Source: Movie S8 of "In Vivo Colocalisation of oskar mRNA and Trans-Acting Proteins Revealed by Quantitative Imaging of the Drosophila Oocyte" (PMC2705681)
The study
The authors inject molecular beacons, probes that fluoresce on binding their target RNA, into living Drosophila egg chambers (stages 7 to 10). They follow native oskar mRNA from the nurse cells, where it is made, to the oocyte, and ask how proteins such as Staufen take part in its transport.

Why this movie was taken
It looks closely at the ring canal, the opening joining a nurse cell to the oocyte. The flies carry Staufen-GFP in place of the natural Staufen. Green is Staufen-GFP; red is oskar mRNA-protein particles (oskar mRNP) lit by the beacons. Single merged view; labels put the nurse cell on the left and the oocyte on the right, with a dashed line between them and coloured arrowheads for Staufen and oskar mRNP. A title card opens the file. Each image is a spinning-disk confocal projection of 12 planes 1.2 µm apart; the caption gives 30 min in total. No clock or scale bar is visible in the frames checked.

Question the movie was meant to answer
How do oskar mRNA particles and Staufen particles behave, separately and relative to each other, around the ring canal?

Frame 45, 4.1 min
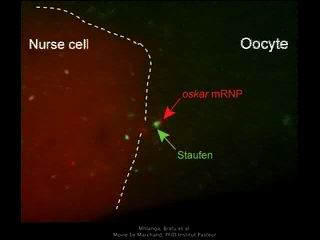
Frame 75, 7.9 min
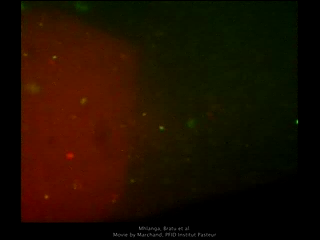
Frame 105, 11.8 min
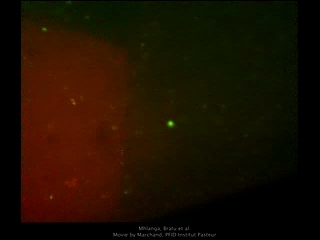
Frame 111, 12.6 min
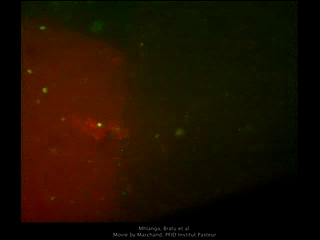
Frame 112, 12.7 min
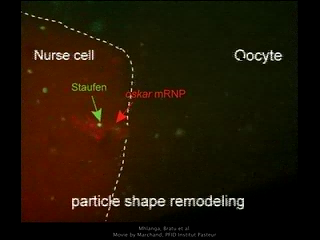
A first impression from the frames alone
An irregular oskar patch stays in the nurse cell for minutes, then is gone when the large oskar cloud appears at the canal. Frames: an oskar-rich, nearly Staufen-free patch is present at 5.1, 5.9, 6.8, 7.7, 7.9, 8.5, 9.4, 10.3 and 11.8 min and changes position only slowly, unlike the mobile specks. At 12.6 min it is not seen at its old site, and a larger cloud of similar ragged texture lies at the canal. The notes treat the cloud as sudden and do not mention this patch. Inference: the nurse cell may hold oskar in a static depot and release it to the canal as one bulk shipment. The cloud is larger than the patch, so the patch would have to spread or recruit more mRNPs. Leaving the imaged depth by coincidence is equally possible, because no intermediate position links the two.

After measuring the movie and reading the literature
Small oskar patch cannot supply the canal cloud
In one egg chamber a small ragged clump of oskar RNA stays in the nurse cell for about 19 images and vanishes just as a huge oskar cloud appears at the canal, but its signal is at most about a sixth of the cloud's at first sight and usually under a tenth of it later, so it is very unlikely to be the cloud's only source.

oskar mRNA is made in nurse cells and enters the oocyte through ring canals. The first reader saw a ragged oskar patch in the nurse cell, gone when a large cloud lies at the canal, and proposed a depot shipped in bulk.

The tests that would settle this, following planes one by one or marking the patch, cannot be run on this file. The signal budget could be, and it goes against the idea.

The observation holds, once in one egg chamber. The patch is detected in 17 of 19 distinct images from frame 54 to 110. It moves early, then stays put; part of the motion is drift. It is Staufen-poor, not Staufen-free. It is dimmer at 109/110 and at background from 111, and does not return by frame 183.

The cloud is much larger. Nothing is found at the canal at frame 110; the cloud measures 19,754 at 111 and 37,350 at 136. The patch's best value is about 2,900, or 15-17% of the cloud at first sight and about 8-13% afterwards, and usually less. It was still dimly at its old site one image before, about 70 pixels from the cloud centre. Values are uncalibrated.

Losing a patch is not special to the cloud. Of three interior patches tracked for at least three detections, all were lost, two of them with no canal cloud. Three is a small number and one track is mixed. A further long-lived patch at the cell edge is smooth and may be background, so it is not used. In four other movies, viewed as samples, no paired loss and cloud was seen; two show ragged clusters.

Some results favour a focus change. A reference spot dims alongside the patch over frames 104-111. Over the whole period they are uncorrelated (r = -0.03), and the spot recovers while the patch does not. Focus remains possible, and would still mean two objects. The patch signal also dips at frame 75 and recovers.

The best account is two independent objects (about 80%): an ordinary oskar cluster that disperses or leaves the imaged depth, and a larger mass that enters the projection. Both origins are inference. A minor contribution is not excluded.

The source paper reports the cloud as a big particle that funnels through and breaks up, and describes stalling and reshaping. Figures 2 and 4 and the supplementary PDF do not show the patch. What is left as new is one unremarked patch and a coincidence.

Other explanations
1. Patch is a depot released as one bulk shipment and is the cloud's sole source (about 2%). For: timing, ragged red-rich texture. Against: at most about 15-17% of the cloud's first signal; it dimmed beforehand; no intermediate position. Brightening of beacons on release could raise signal, untested.
2. Patch adds a minor share to a cloud from several sources (about 8%). For: not excluded; the paper says aggregates acquire and lose particles. Against: no converging particles detected at frame 110.
3. A focus or tissue shift near frame 111 hid the patch and revealed the cloud (about 30%; a form of the two-object account, so it overlaps). For: the reference spot dims over frames 104-111 as the patch does. Against: no overall correlation (r = -0.03), and the spot recovers while the patch does not.
4. Codec artefact or splice (under 5%). For: frozen and re-encoded frames. Against: continuous landmarks; patch absence and cloud persist through 20 later distinct images sampled to frame 183.
5. Probe aggregate rather than oskar RNA: cannot be excluded, no probe control in this movie.

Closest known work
Nearest: PMC2705681 (source, opened, parts read). Same: this movie, large oskar aggregates that stall, reshape, cross and break up. Left as new: only the uncited patch and its loss as the cloud appears, n = 1.
PMC8896832 (opened, passages): bulk movement of mitochondria and Golgi units from nurse cell to oocyte through ring canals, attributed to dynein-driven microtubules. Differs: the passages read do not follow oskar through the canal or describe a depot.
PMC3105097 (opened, passages): cites Snee and Macdonald 2009 for oskar RNPs in enlarged sponge bodies on nutritional restriction. Differs: no release to the canal.
PMC5286366 (opened, passages): oskar mRNPs in nurse-cell cytoplasm load kinesin-1 on nuclear export; no patch or depot.
PMC2585615 (abstract only): live oskar particles in oocytes.

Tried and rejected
Dark hole as drift landmark: the search mostly jumped to the window edge. First landmark script gave no output. A wide patch window was contaminated by captions; replaced in a check. The static patch near (56,120) as a control: smooth and at the cell edge, so dropped. Frame-169 object as a returning patch: compact and brief, rejected. S7 clusters: saturated at 255, no ratio drawn. No micron conversion: no scale bar in the movie.

